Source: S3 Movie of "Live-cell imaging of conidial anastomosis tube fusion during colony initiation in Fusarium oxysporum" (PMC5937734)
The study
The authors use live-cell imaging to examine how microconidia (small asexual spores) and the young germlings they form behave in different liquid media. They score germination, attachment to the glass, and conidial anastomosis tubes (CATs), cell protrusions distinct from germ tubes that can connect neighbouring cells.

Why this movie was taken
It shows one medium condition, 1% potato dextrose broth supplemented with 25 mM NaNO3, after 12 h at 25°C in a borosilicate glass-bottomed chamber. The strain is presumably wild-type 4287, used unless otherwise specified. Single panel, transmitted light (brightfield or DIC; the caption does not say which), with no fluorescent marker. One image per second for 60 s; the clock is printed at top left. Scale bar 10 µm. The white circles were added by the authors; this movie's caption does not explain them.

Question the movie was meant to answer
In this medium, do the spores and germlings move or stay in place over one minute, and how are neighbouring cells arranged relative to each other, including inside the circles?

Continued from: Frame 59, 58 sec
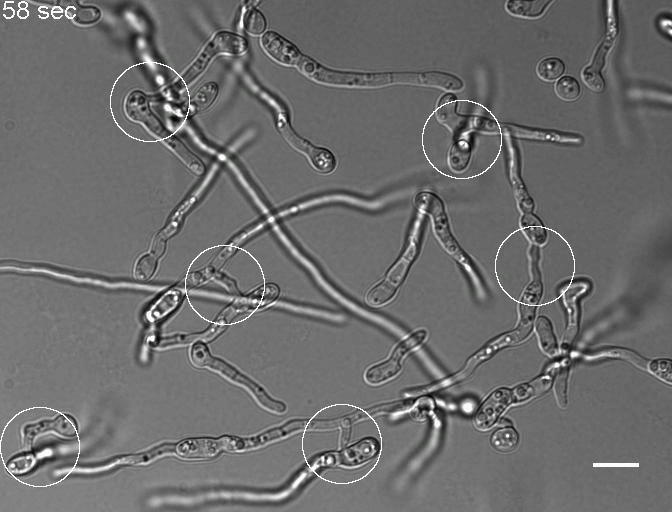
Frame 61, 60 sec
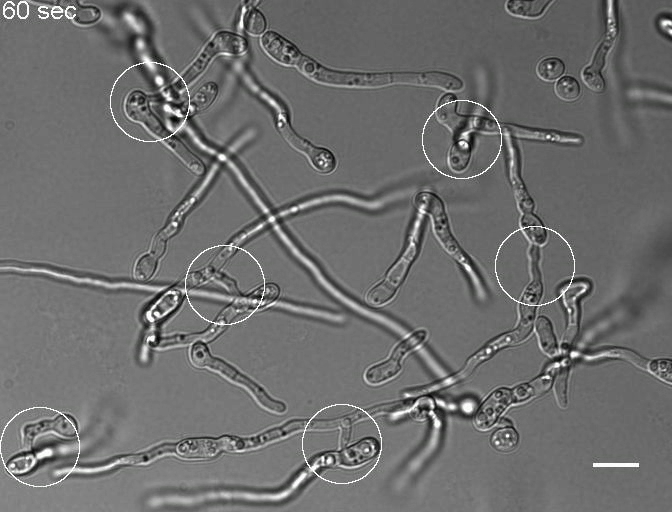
The in-focus germlings and the two round spores without germ tubes end the minute still anchored, while the free end of the long blurred hypha swings by about 0.5 µm in these two seconds and carries the oval spore of the upper-left circle slightly with it. Adhesion to the glass thus probably holds the cells that lie on it, without needing bridges, whereas hyphae growing up from it stay free. Nitrate's part cannot be judged from this medium alone, but in this species CAT fusion does not occur in the same broth without it (PMC8780837).

The circled cells are arranged side to side, end to end or tube to spore, with slender CAT-like links clearest in the lower central and right-hand circles. Elsewhere overlap hides the junctions. The long upper germling's tip lies within about a micrometre of a spore body at the upper-right circle, yet shows no visible bridge, so closeness alone does not mean a link has formed.

Stable neighbours should help CATs reach a target, but these links formed before the movie and nothing visibly crosses them, so fusion remains unproven. The sharp tips have advanced by less than about 0.1 µm in the minute, which still allows growth at the slow average pace that 12 h of germling length implies.

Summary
Young *Fusarium oxysporum* germlings form a crowded population here, glued to the glass where they lie on it and free where they grow up from it. After 12 h, most microconidia have germinated, while a few round spores have no visible tube. Germ tubes explore and feed the cell, while CATs are thought to link neighbours so that cytoplasm can be shared. Slender CAT-like links are already present at 0 sec, clearest in the lower central and right-hand circles, so their growth and homing were not recorded.

From 0 to 60 sec, in-focus cells on the glass and the links keep their positions to within about 0.1 µm. The touching pair of round spores without tubes is as still as the linked cells, so adhesion is the likeliest cause and bridging is not required. A long, out-of-focus hypha does move: it rocks about a holding point just below the upper-left circle, and its free end swings through about 1 µm. A second overlying hypha sways by about half as much. The oval spore in the upper-left circle rocks with the first hypha, so it is probably held by that hypha, not by the glass.

The sharp tips advance by less than about 0.1 µm in the minute, which still fits the slow average growth that 12 h of germling length implies. Inclusions rearrange locally by a few tenths of a micrometre, and one in the long upper germling jumps back from the tip by about 1.5 µm between 7 and 9 sec. There is no directed stream and no visible transfer across links, so fusion is unproven.

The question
The spores and germlings on the glass stay in place; only hyphae above it, and one oval spore beside such a hypha, sway. A companion movie in the same broth without nitrate (S1) shows germlings shifting visibly over the same minute, by micrometres in many cases, so this stillness is a real difference between the media. A further movie (S4) reports that adhered germlings here resist added water droplets.

Arrangement is answered partly. Circled neighbours lie side to side, end to end or tube to spore. A bridge about 6 µm long is clear in the lower central circle, and a slender tube joins two cells in the right-hand circle. The lower-left and mid-left links are plausible CATs, but overlap or defocus hides junctions in both upper circles. The caption of S2 uses such circles for germlings undergoing CAT fusion, so they probably mean the same here. No frame establishes fusion, and in S6 CAT homing alone took about 53 min, far longer than this movie. Other work in this species finds that CAT fusion needs the added nitrate (PMC8780837).

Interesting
1. The rocking hypha slides past the short germling it crosses without moving it, and the hypha over the mid-left circle sways while the linked cells stay still. Relative motion thus separates overlap from true joins even without a stain. Confidence is high for these two crossings. Gentle flow during imaging could test the other crossings in the same way.

2. The lower central bridge meets a germ tube more than 20 µm from its probable spore body. CAT-like links may therefore form on older germlings, not only between adjacent spores. Contact is fairly certain; CAT identity and fusion are less so. Hours-long time-lapse would show which partner initiated it, and mixing strains with different cytoplasmic fluorescent proteins would test transfer.

3. The long upper germling's tip lies within about a micrometre of a spore body without a visible bridge. In this species germ tubes tend to avoid neighbours while CATs seek them (PMC8780837), so this tip may simply be passing, or it may lie at another height. Confidence is low. Confocal stacks with a wall stain, then longer imaging, would separate these.

4. Some germlings have a pale, probably vacuolated spore and a granular tube, while another keeps refractile inclusions in its spore. Cells may differ in how they mobilise reserves. The contrast is visible, but its meaning is uncertain. Lipid and vacuole dyes, followed over hours alongside growth rate, would test it.

